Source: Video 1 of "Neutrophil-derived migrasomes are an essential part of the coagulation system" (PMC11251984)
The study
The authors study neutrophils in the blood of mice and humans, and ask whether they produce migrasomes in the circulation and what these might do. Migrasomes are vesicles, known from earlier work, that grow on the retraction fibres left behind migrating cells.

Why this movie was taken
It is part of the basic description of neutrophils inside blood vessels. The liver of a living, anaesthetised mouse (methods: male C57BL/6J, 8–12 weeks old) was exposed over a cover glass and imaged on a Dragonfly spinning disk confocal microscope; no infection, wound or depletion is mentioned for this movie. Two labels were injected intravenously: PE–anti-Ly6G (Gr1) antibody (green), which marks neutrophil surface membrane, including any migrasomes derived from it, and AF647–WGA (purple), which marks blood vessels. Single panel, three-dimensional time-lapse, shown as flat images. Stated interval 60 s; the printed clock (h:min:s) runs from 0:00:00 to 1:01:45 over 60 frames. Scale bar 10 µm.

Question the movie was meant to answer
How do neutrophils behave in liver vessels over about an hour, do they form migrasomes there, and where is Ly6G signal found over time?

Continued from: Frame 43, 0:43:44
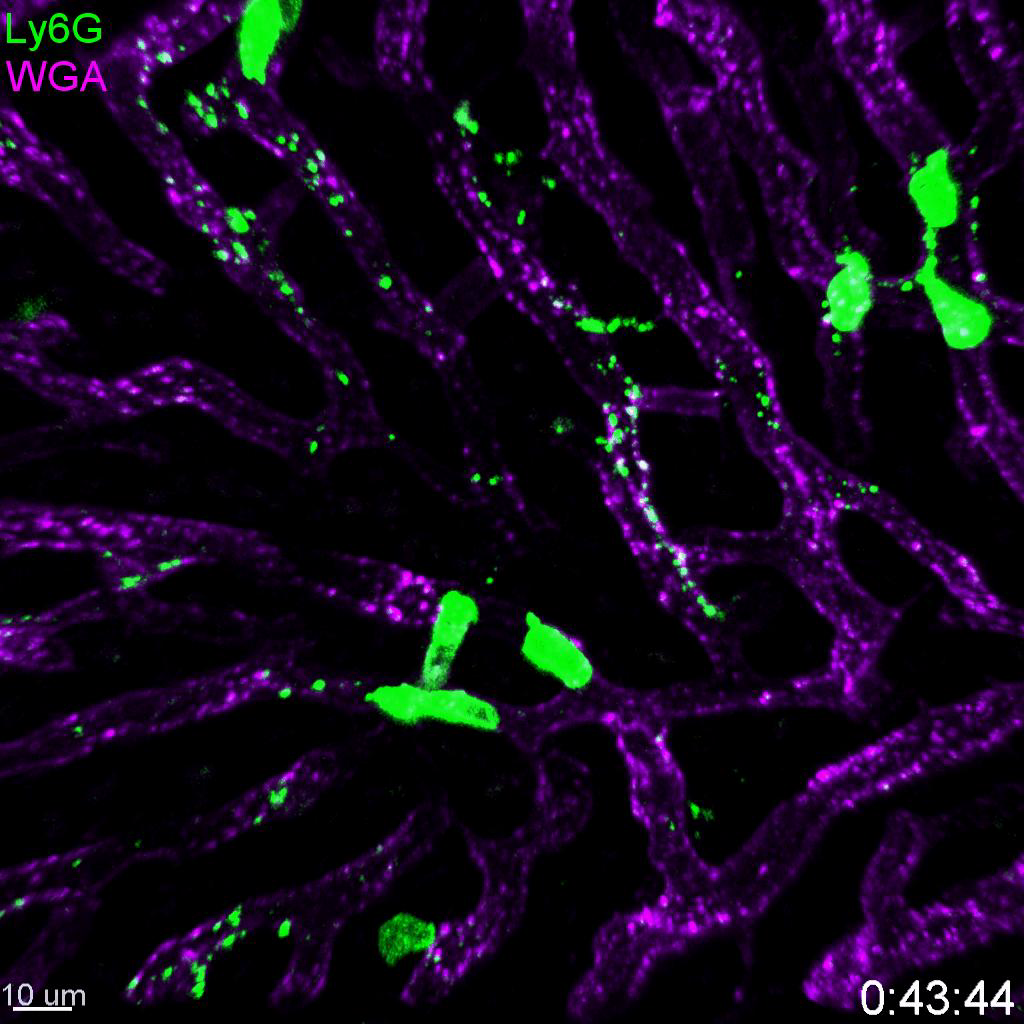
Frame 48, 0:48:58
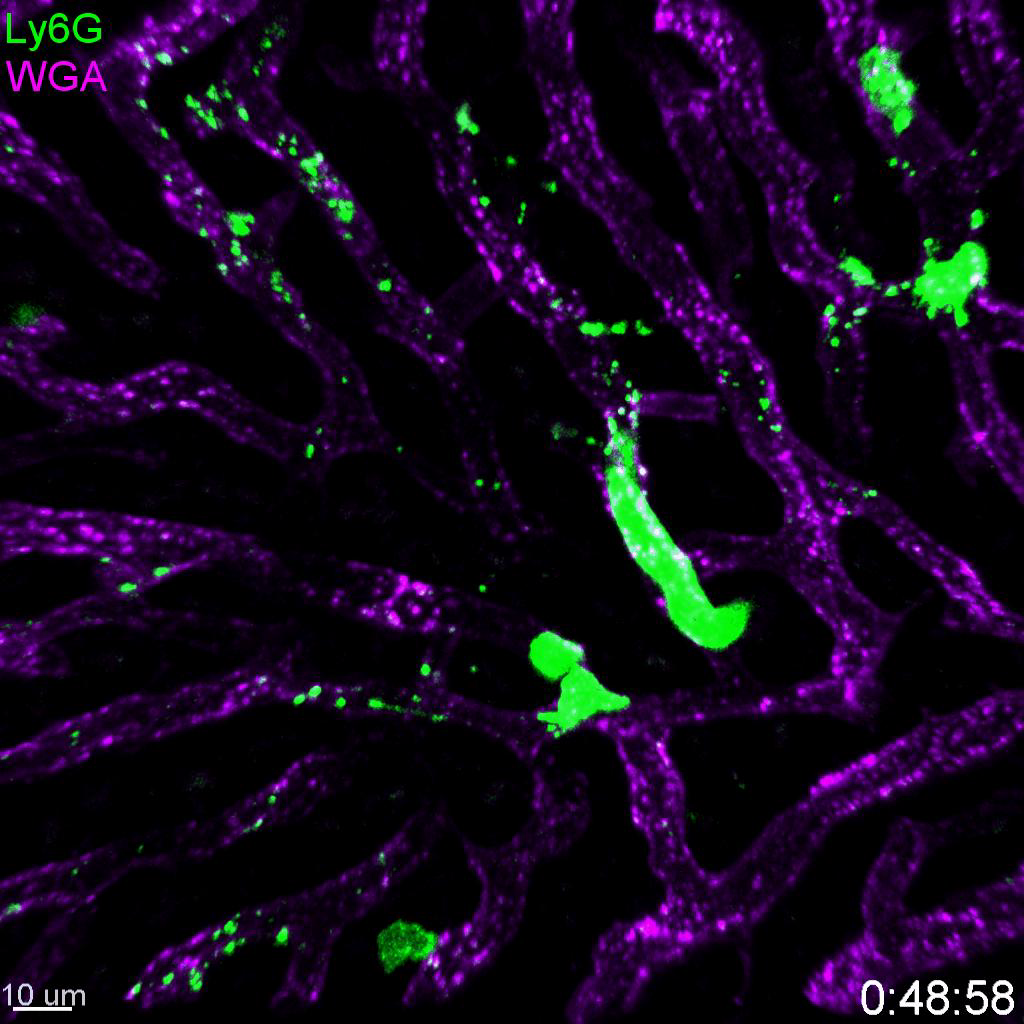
Neutrophils choose routes at sinusoid junctions, and the side they abandon yields membrane. The elongated cell left of centre advances about 22 µm to a branch point, drawing out a thin rear strand roughly 20 µm long by 45:50. There it touches the neutrophil already resting beside the junction. It sends a lobe into the descending branch, narrows that to a strand by 46:53, then withdraws it and favours the other vessel. As the rear frees, a row of micrometre-sized Ly6G beads stays behind on a stretch that had almost none, the clearest fit here to a retraction fibre carrying migrasomes.

The central neutrophil finally moves on. Wedged in its narrow connecting channel since about 14 min, it had crept at only about 0.3 µm/min. It now slides down toward the joining sinusoid and is gone by 48:58, leaving a bead about 2 µm across in the channel.

At the upper right, the strand between the separating cells breaks into beads, and the upper cell crawls away up the vessel, with beads below it. The third neutrophil is gone by 44:48, leaving the large fragment uncleared. Several other neutrophils appear in single frames, probably carried by flow.

By 48:58 a roughly 40 µm Ly6G-bright body fills the fast central trail. That seems too long and thick for one neutrophil, so probably several are in file, though one flow-stretched cell is possible.

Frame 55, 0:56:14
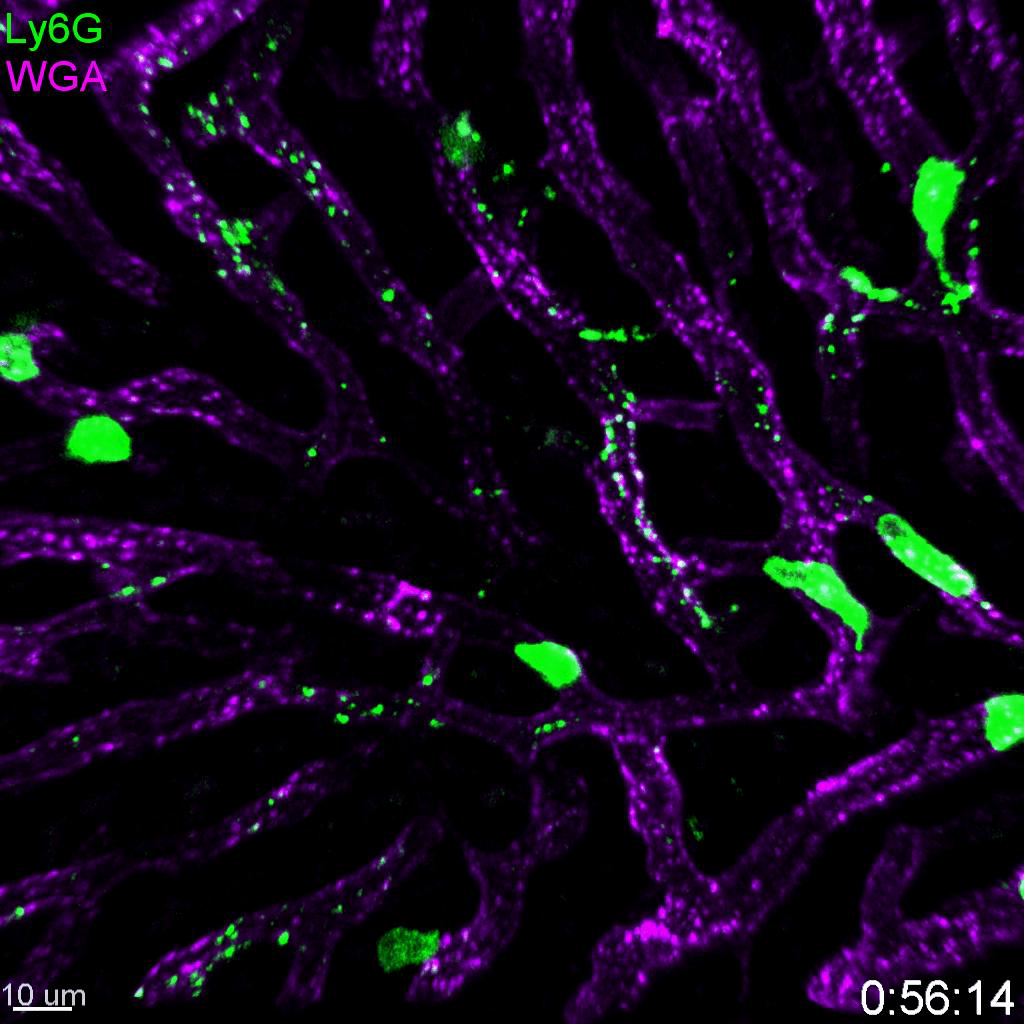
The neutrophils move in two clearly different ways. The 40 µm body vanishes from the fast central trail within a minute, with the beads beneath largely intact. A body about 30 µm long briefly fills the wider lower-right sinusoid at 50:00, perhaps the same group. Such speed favours flow over crawling.

The elongated neutrophil at the junction instead commits to the rightward vessel. It first covers roughly 15 µm/min, trailing a fine strand about 20 µm long at 51:02, then slows, rounds the corner and climbs the next sinusoid at 7–8 µm/min. The strand is lost, but a short row of new micrometre-sized Ly6G beads remains at the junction, again fitting migrasomes.

At the upper-right branch point, the broad neutrophil draws to one side by 50:00 and pulls out several knobbed, branching Ly6G fibres from its spiky rear. This looks like a bundle of retraction fibres anchored at many points. It settles back over them by 53:08, then by 56:14 pulls about 10 µm up the vessel, its thinning tail still attached to the coarse beaded remnant.

New neutrophils arrive, several elongated, while others leave within minutes. Most deposits persist, but some upper-left clumps have shrunk to small beads, by fragmentation, detachment or uptake; dye fading may contribute, since the neutrophil that never moved has dimmed too.

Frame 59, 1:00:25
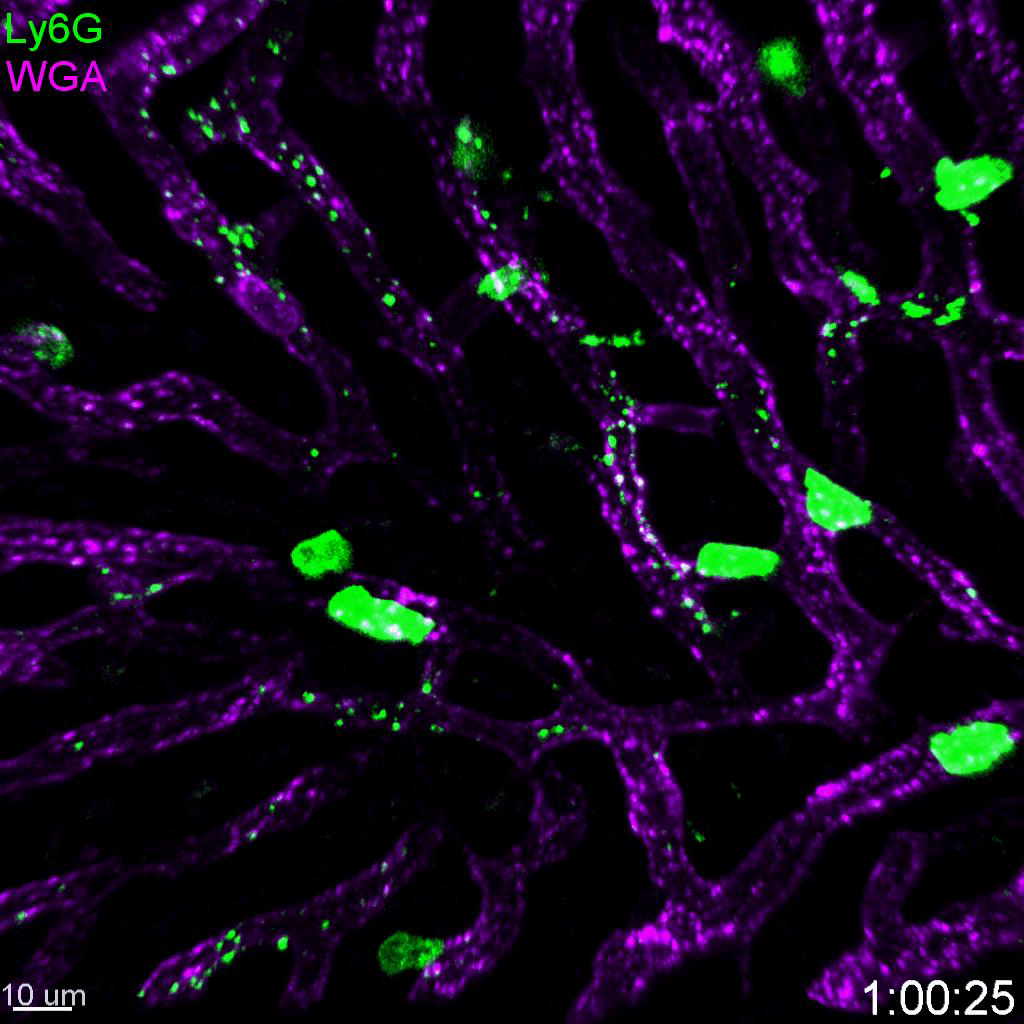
Neutrophils keep crawling and choosing routes at junctions, and shedding varies between cells. The elongated neutrophil retracts its tail, pauses against a second neutrophil near the junction, then turns into a narrow cross-channel at about 5 µm/min. It leaves no obvious Ly6G beads there. The second neutrophil advances about 13 µm in the first minute, then stalls at the junction. Left of centre, a recently arrived neutrophil crawls along the upper limb of its sinusoid at about 11 µm/min, then slows over a WGA-rich patch of wall.

At the upper right, the tail parts from its anchored, beaded remnant by 57:17 and is pulled in. The remnant stays, and a small bead lies below the cell body by 1:00:25, so rear release again deposits membrane.

Another neutrophil rests at the end of the fast central trail from 57:17 to 59:21, then goes, with the beads still in place. A dim neutrophil on the left, probably the same cell throughout, travels roughly 10–15 µm/min where WGA is sparse, then brightens. A change of depth is likely, though one-minute sampling cannot exclude leaving the vessel.

A WGA-bright, Ly6G-negative body about 15 µm long, possibly another leukocyte, lies over the upper-left deposits at 59:21 and about 10 µm downstream at 1:00:25. The Ly6G particles are still there, so its passage did not clear them.

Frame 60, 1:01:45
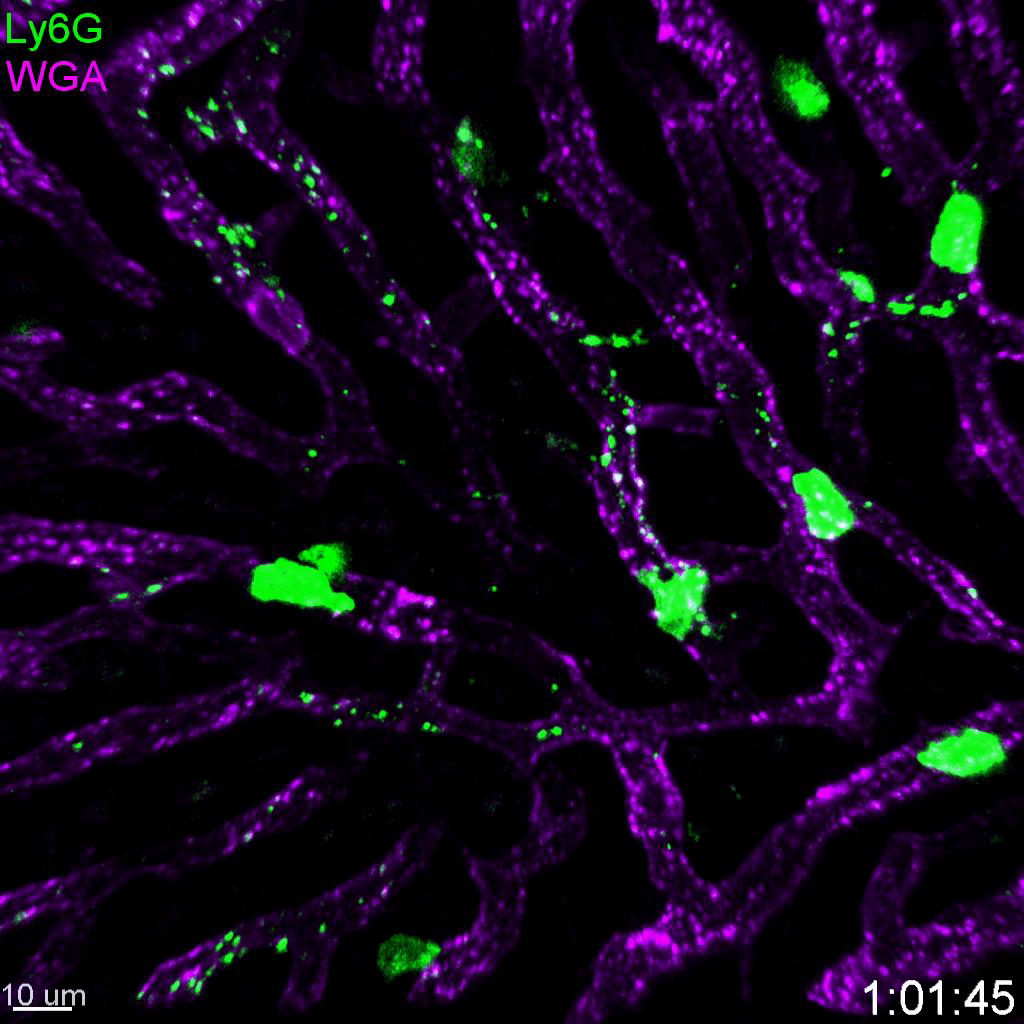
The neutrophils are still crawling, reversing and shedding small amounts of membrane as the movie ends. The elongated cell leaves its narrow cross-channel and spreads over the end of the fast central trail, about 12 µm away. It leaves no obvious Ly6G beads in the channel, so even a tight squeeze need not shed much membrane.

The upper-right neutrophil turns back about 9 µm toward the branch point, with a micrometre-sized bead at its new rear, which fits a migrasome. The junction neutrophil shifts slightly, but the bead at the edge it vacated was there before that cell arrived, so it was only uncovered.

The dim neutrophil on the left fades again as it lies against, and partly behind, the neighbour that has crawled past it. It has therefore changed depth rather than left the field, though its place relative to the vessel wall stays unresolved. The Ly6G-negative body shifts about 3 µm along its sinusoid, supporting a motile cell.

Over the hour, filmed crawling and fast transits left Ly6G membrane in vessels, and much outlasted the cells' visits. Shape alone cannot separate migrasomes from torn fragments, and the deposits' function was not tested.

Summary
Neutrophils arrive in liver sinusoids, arrest or crawl along the walls, and move on. Contraction probably pushes the body forward while the rear stays stuck, so membrane is drawn into strands and left behind as beads or torn pieces. Many Ly6G particles were already present at 0:00:00, and cells often covered them and exposed them again little changed (16:44, 23:59, 43:44). By 8:19 three cells had polarised and were pulling out tethers; by 16:44 these had parted, leaving a trail, a clump, a bead and one 5 µm fragment. Crawling cells mostly covered 4–8 µm/min, with faster surges, reversed direction (36:25, 39:33) and chose routes at junctions (48:58, 51:02). One stayed wedged in a narrow channel for over 30 min before moving on (48:58). Others came and went between frames, probably carried by flow. One fast transit left strands reaching back about 90 µm at 28:08, which then beaded. Shedding varied: some cells left rows of beads or branching fibres (48:58, 50:00), others almost nothing (39:33, 1:01:45). Many deposits persisted to 1:01:45, while others thinned, fragmented or disappeared, partly perhaps through dye fading. One neutrophil, low in the field, never left its site.

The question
The movie answers this partly. It clearly shows neutrophils arresting, crawling and passing quickly through liver vessels, and leaving Ly6G-labelled membrane there (8:19–16:44, 28:08, 45:50–48:58, 57:17). Ly6G is found on cell bodies, trailing strands and vessel-associated particles, many of which outlast the cell's visit. The best migrasome candidates are micrometre-sized beads on thin rear strands, especially at 23:59, 45:50–48:58 and 51:02, where beads appeared on a stretch with almost none before. Their identity remains unproven. WGA also stains migrasomes (PMC6389894), but here it labels the vessel wall too, and no independent marker or ultrastructure is shown. Torn fragments or pearled tethers could look alike, and Kupffer cells can rip pieces off antibody-coated crawling iNKT cells (PMC5585239), so an injected antibody might itself add fragments. Particles present at 0:00:00 have unknown origin. The deposits' function was not tested.

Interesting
1. Flow may make trails. The roughly 90 µm strands at 28:08 appeared within one frame interval, suggesting a tethered cell dragged by blood. Moderately sure, since the passage was not filmed. Image at several frames per second with a flow tracer, and add tetraspanin-4 and other migrasome markers to compare these beads with crawling-derived ones.

2. Neutrophils repeatedly stop on the same trail end (35:23, 39:33, 57:17–59:21, 1:01:45). Residual membrane might promote arrest, but a narrow junction, adhesive endothelium or Kupffer cells could do so too. The recurrence is clear; the cause is a guess. Compare arrest at matched junctions with and without deposits, and block candidate adhesion molecules.

3. Some Ly6G travels without a visible neutrophil. A rimmed spot moves at about 4–5 µm/min from 34:19 to 43:44, and a clump goes up the upper-right side vessel at about 3 µm/min from 27:06 to 32:17, against the direction of the neutrophil that left it. Other cells may carry captured neutrophil membrane, which would be one way deposits move or clear. Low to moderate confidence, because small neutrophil fragments are possible. Label monocytes and Kupffer cells, and use a neutrophil membrane reporter to exclude free antibody uptake.

